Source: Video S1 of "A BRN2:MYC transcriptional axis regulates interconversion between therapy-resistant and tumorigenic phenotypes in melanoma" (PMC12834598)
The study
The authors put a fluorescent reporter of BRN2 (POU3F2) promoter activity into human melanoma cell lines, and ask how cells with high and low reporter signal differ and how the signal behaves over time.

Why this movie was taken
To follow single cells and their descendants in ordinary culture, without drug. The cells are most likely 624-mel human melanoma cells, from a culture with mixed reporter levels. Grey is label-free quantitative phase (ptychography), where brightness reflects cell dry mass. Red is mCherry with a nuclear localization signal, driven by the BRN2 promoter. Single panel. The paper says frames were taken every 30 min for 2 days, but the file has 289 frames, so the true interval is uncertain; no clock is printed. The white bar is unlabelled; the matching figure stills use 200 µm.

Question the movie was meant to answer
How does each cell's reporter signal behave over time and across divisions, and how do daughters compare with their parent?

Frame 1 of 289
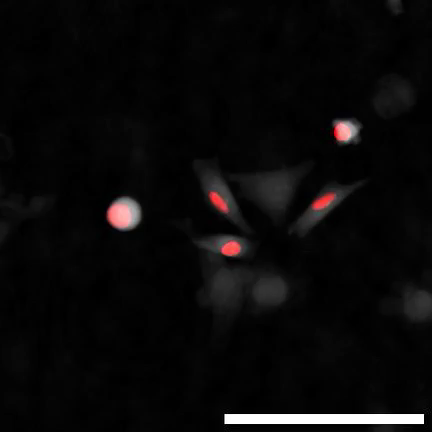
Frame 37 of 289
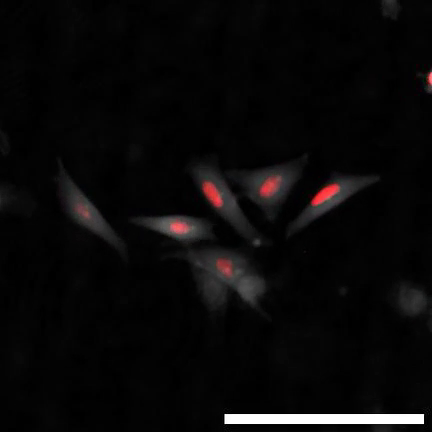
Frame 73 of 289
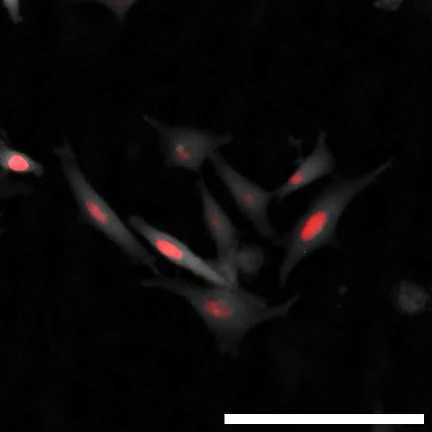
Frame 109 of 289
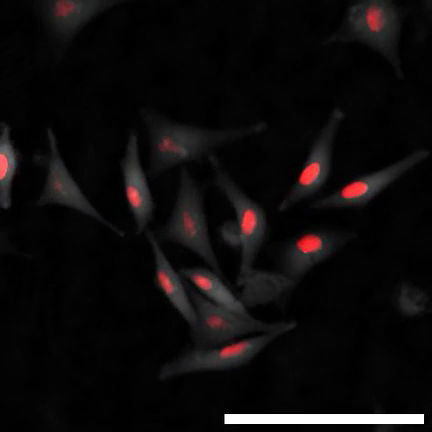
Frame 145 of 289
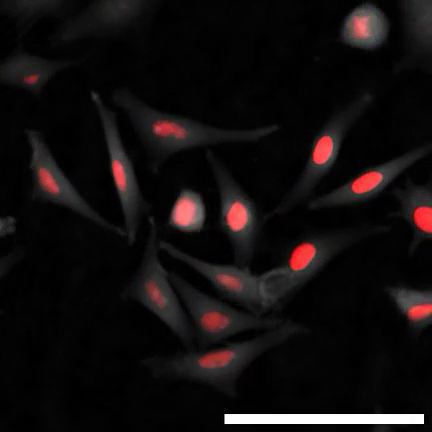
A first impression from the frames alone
One line keeps high reporter through three divisions, then a single branch drops while its sister and cousins stay high. Seen: the bright spindle divides around frames 76-83. Its lower daughter stays bright to about 157 and is a touching pair by 163. Both of those cells stay bright to about 240 and divide nearly in step around 245-247. By 251 the four products are in place. From about 256 to 289 three remain strongly labelled, while the lower-left one, sister of a bright cell, falls to a dim, patchy nucleus and stays low. The adjacent bright pair that matches so well to the end is therefore made of cousins, not sisters. Inference: a stable protein diluted through three divisions would fade, so the high state needs continued BRN2-promoter activity. The final drop lasts for tens of frames, so it outlasts the post-mitotic re-import dip. Unequal flattening and display clipping remain alternatives.

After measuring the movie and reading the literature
Bright cell family; one branch's dimming probably optical
One family of melanoma cells keeps its reporter bright through three divisions, and the one great-granddaughter that seems to switch off starts equal to its sister and fades within about ten frames while thinning, which is probably too fast for loss of a stable protein and may be mostly a display effect.

Three things limit this verdict. The movie holds a clipped overlay, not raw mCherry; there is no reporter-free cell; and the dim cell never divides again, so it cannot be compared with its relatives at equal shape.

The pedigree drawn by the first reader holds at full rate. The founder divides at 77-80, its lower daughter at 161-164, and both granddaughters at 245-248. Three of four final cells stay bright and one, L2, turns dim. The matching neighbours are cousins. An unrelated division beside them at 247-248 leaves about a 15% chance of a swap.

Persistence is real in the display: red rises 1.5- to 2.4-fold in three of three interphases, so the family keeps making reporter. The paper already states such inheritance. That this reflects promoter activity is inferred.

The final drop is doubtful as a switch. L2 equals its sister at frame 250 (35.8k and 37.0k), so no asymmetric partition is seen. It then loses 95% of displayed red in ten frames and later flickers several-fold. Its centre grey falls from 62 to 43 meanwhile, while its three relatives thicken. Two other hand-picked cells also dim when thin, one without dividing and one, a relative, recovering as it thickens. In both movies, 11 of 11 nearly red-negative flat cells gain more than 20k on rounding, whereas 8 of 9 bright ones gain nothing.

Several measurements go against a purely optical reading. None of 46 round cells lacks red, so autofluorescence or crosstalk may supply those gains. The bright lower daughter is nearly as thin as faded L2, with 3 of 77 frames at the same centre grey. L2's surroundings are no thinner than its sister's. L2 stays low for some thirty frames. The paper's integrated data also contain a steep fall in one cell (Fig. S6B). Thickness therefore modulates the signal within a cell but does not set it between cells; a modest true decline could be enlarged by a display floor.

I put display and flattening as the main cause at about 65%, and a promoter switch as the main cause at about 15%. The paper reports asymmetric divisions as a class and plots other lineages (Fig. 3A, 3C). What is left is one unlabelled pedigree and a caution for this video: near-zero red in flat cells should not be read as reporter off. I do not extend it to the authors' raw measurements. Raw integrated intensity with a reporter-free control would settle it.

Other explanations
A. Real post-mitotic loss of promoter activity in one sister as main cause. For: 1 of 4 cells stays low to the end; a bright relative remains bright at nearly the same thickness. Against: speed, flicker, concurrent thinning. About 15% as main cause; about 45% as a smaller contributor enlarged by the display.
B. Unequal partition. Against: L1 37.0k and L2 35.8k at frame 250, both below heavy clipping (L2 clip 0.01, L1 0.16 at 251), so a modest inequality could be hidden. About 3%.
C. Delayed nuclear re-import. Against: L2 is bright at 249-251 before it fades. About 1%.
D. Identity swap at 247-248. For: three crowded divisions, and a dim daughter from the neighbour. Against: shortest motion. About 15%; it would remove the sister comparison, not the fading itself.
E. Focus or global flicker. L2 versus frame total: Spearman 0.37, p=0.06. May contribute; neighbour L1 is steady (CV 0.08).
F. Bleaching. Against: three relatives brighten in the same field.

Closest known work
Nearest: PMC12834598 (source, opened): same recording, stable inheritance with occasional asymmetric division or switching. Left as new: only this family's unlabelled pedigree and the caution that displayed red in this video depends on cell shape.
PMC10628298 (opened): drug-naive melanoma states inherited over several divisions, primed cells estimated to switch every 5-8 divisions. Same idea; different state and method (barcodes, scRNA-seq), no sister imaging.
PMC11368818 (opened): projection and diffraction bias widefield single-cell intensity and can imitate biological heterogeneity. Same class of caution; microbes, not spreading mammalian cells or display thresholds.

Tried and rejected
Automatic search for rapid non-mitotic drops: 1 event in main and 2 in the other movie, but it missed the two drops seen by eye, so it failed its positive control; frequency of such drops is unknown. The first rounding table included arriving cells; a check replaces it with in-place events, not all checked by eye (neighbours can enter the 26-px aperture). Early founder/F2 coordinates were wrong and redone in a check. D1 tracks swapped identity and were dropped. Fixed-thickness prediction of brightness failed. Searches for sister/cousin reporter similarity, shape effects and mCherry turnover gave no direct match or usable half-life.

